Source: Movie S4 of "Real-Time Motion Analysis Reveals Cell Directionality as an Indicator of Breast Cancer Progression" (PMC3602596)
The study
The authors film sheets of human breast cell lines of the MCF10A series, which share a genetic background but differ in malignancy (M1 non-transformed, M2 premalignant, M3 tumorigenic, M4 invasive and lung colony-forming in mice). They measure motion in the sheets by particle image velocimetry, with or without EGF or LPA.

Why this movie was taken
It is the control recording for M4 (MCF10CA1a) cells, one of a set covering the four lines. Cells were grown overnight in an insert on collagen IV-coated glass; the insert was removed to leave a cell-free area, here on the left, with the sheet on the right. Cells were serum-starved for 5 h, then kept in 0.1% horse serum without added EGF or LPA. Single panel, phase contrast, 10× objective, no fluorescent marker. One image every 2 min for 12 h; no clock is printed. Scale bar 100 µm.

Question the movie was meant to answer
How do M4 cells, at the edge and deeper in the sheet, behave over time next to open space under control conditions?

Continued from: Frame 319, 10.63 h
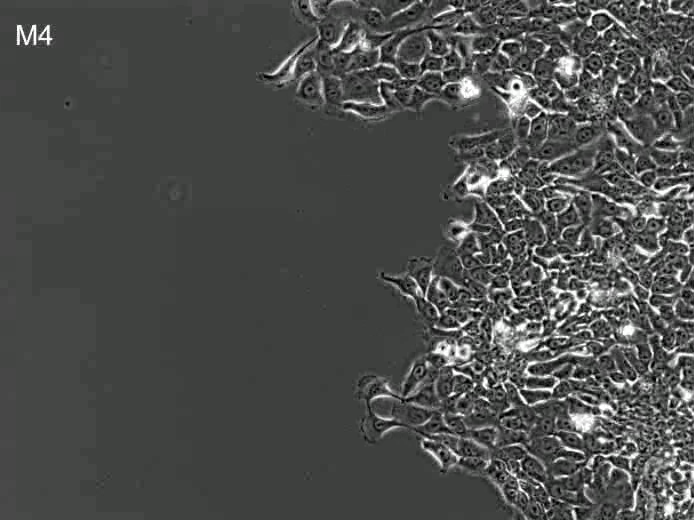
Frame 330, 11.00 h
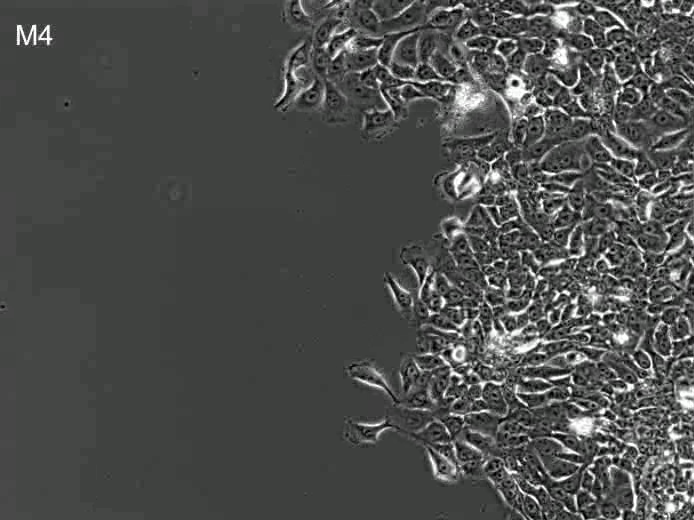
The M4 sheet loosens contacts between its leaders without yet losing cohesion. The two neighbours at the lower lobe gain about half to nearly one cell width each, and their contact parts between about 10.86 and 10.93 h. Each becomes a fan-fronted cell on its own thin tail to the sheet, so opposing traction has probably outpulled that junction while the rear ones hold.

The bay between the top lobe and old cluster fills from about 10.76 h. There, the bright mass at the lobe's base becomes granular and a broad, thin film spreads from it to the cluster. A living cell re-spreading its lamella fits, but swelling of a dying cell could look similar. The top lobe's spindle swings down and back, while cells beneath it protrude. The midway leader narrows without net gain as the corner cell pushes out.

Above the lower lobe, the two daughters flatten back into the edge by about 10.86 h, completing that division, while the long-lived round body beside them stays round.

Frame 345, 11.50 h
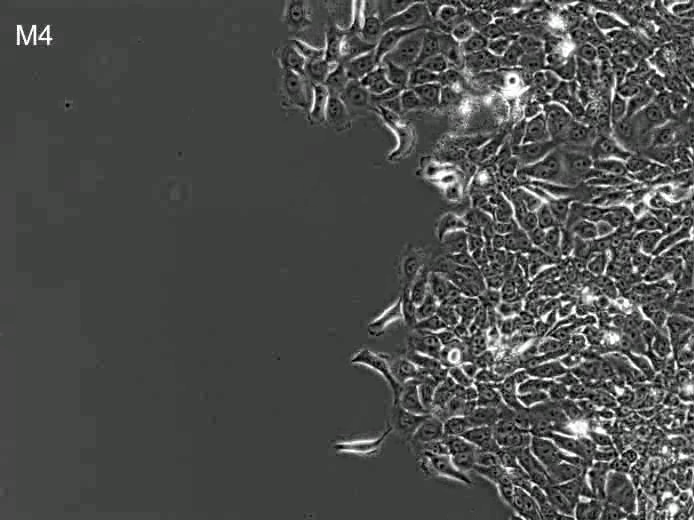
The M4 sheet comes close to losing a cell, but no clear detachment is visible. At the lower lobe, one of the two separated leaders collapses its fan from about 11.3 h into a narrow spindle, gaining under one cell width. Its tail is now so fine that I cannot be sure it still touches the sheet; probably front traction is outpulling its remaining junctions. Its former neighbour pulls in slightly instead, its base drawn into a smooth concave margin, so similar tethers meet different fates.

The midway leader shortens by about 11.2 h, then re-extends downward, a repolarisation without net gain. The top lobe's tip broadens, while an underside cell stretches into a tethered crescent toward the old cluster.

At the lobe's base, the granular film fades and breaks into bright patches, favouring a swollen, dying cell over the re-spreading lamella considered at 11.00 h. In the old cluster, the bright rounded bodies separate and elongate outward after 11.33 h; delayed division or simple re-spreading could explain this.

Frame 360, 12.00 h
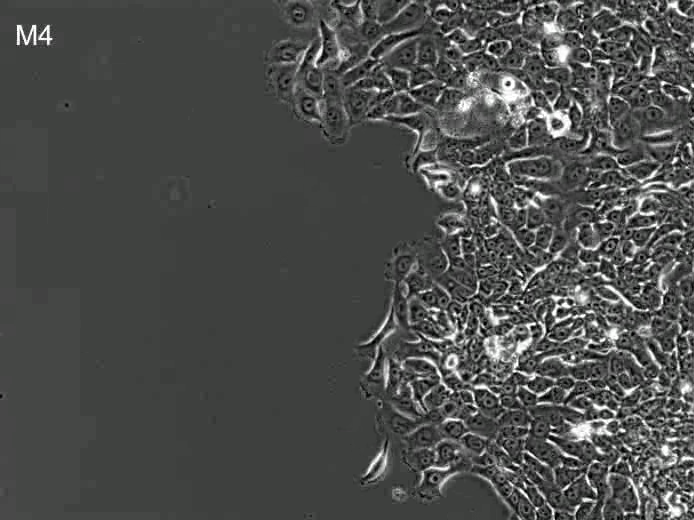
The M4 sheet ends the recording by drawing its most stretched cell back rather than releasing it. The lower-lobe spindle pulls in its front within a few minutes, between about 11.53 and 11.60 h, recoils by about one cell width, then elongates again close to the margin. Probably its front adhesions let go while the tail held; contact at the end remains uncertain. Its former neighbour folds into the edge, and the midway leader extends down toward it, filling most of the hollow between. A small granular body separates from the bottom edge cell, probably a fragment or dying cell rather than a migrant.

The top lobe's crescent reaches the old cluster by about 11.67 h, linking their edges. Behind it, the granular film regains a rounded outline, so it had not simply faded; a swollen dying cell still fits. A nearby cell rounds by 11.77 h, possibly entering mitosis.

Over 12 h without added EGF or LPA, M4 cells advanced unevenly but cohesively, with rearrangement deep in the sheet and no clearly lasting single-cell escape.

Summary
M4 cells moved into open space as an uneven but connected sheet, despite starvation and no added EGF or LPA. During the first 1.5 h the edge mainly remodelled: front rows drew back slightly, then began moving outward. From 1.5 h the rows behind travelled outward with the edge, and by 3 h lobes had formed. By 12 h the top lobe had gone roughly 400 µm, though some of its cells may have entered from beyond the field. The lower lobe gained roughly 300 µm and the old foremost cluster about 150 µm.

Edge cells took turns leading, each probably pulling by actin-driven protrusion while its rear stayed tethered. Most were then reabsorbed or overtaken (midway spindle, 6.3–7.6 h; top-lobe underside leader, by 10.4 h). The hole enclosed at 6.3 h was filled by 7.6 h. Cells divided throughout, probably at 1.2–2.0 h and clearly at 7.0–7.3 h, around the old cluster at 9.4–9.8 h and above the lower lobe at 10.6 h. The most stretched leader nearly separated at 11.5 h, then recoiled.

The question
Largely answered for this sheet. Edge M4 cells protrude, stretch, repolarise and exchange leadership, and no cell clearly and lastingly escapes (6.32, 8.52, 11.50 and 12.00 h). Image velocimetry shows outward motion deep in the sheet as well, but weakening with depth: at 4.5–6 h it averages about 19 µm/h within 100 µm of the edge and 6 µm/h at 200–300 µm. A round body behind the midway margin, followed from 5.68 to 12.00 h, drifted outward about 100 µm, less than the edge beside it; it may ride on top.

Companion movies, one per condition, suggest the difference is coordination. Between 3 and 9 h, the ratio of net to total motion near the edge was about 0.7–0.8 here, but about 0.9 in the M1 control and in M4 with LPA. With LPA, M4 also moved outward at about 30 µm/h from the start. One movie each cannot show how variable this is.

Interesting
First, separating leaders usually recoil or are reabsorbed. Residual cadherin junctions may hold them, or polarity may be too brief for escape without growth factor. The M1 control also grows slender, nearly separate leaders, so this is not a sign of malignancy by itself. I am confident of the behaviour, not the cause. Labelled E-cadherin and actin, cadherin blocking and added EGF would test this.

Second, four neighbours in the old cluster divided within half an hour while that edge stalled. In other cells, mitosis reduces integrin adhesion to the matrix (PMC10104879), which could cause the stall. Afterwards a daughter at the corner stretched outward, starting before a nearby taut strand shortened, so re-spreading explains its start better than released tension. The divisions are fairly certain; the links are guesses. Cell-cycle reporters, mitotic arrest and laser cutting of a strand could test them.

Third, the granular film at the top lobe's base ends as a rounded structure about 100 µm across. That is large for one dying cell, so that reading is insecure; a fluid-filled blister or several cells are alternatives. Confidence is low. Confocal sections with membrane and death dyes would distinguish them.

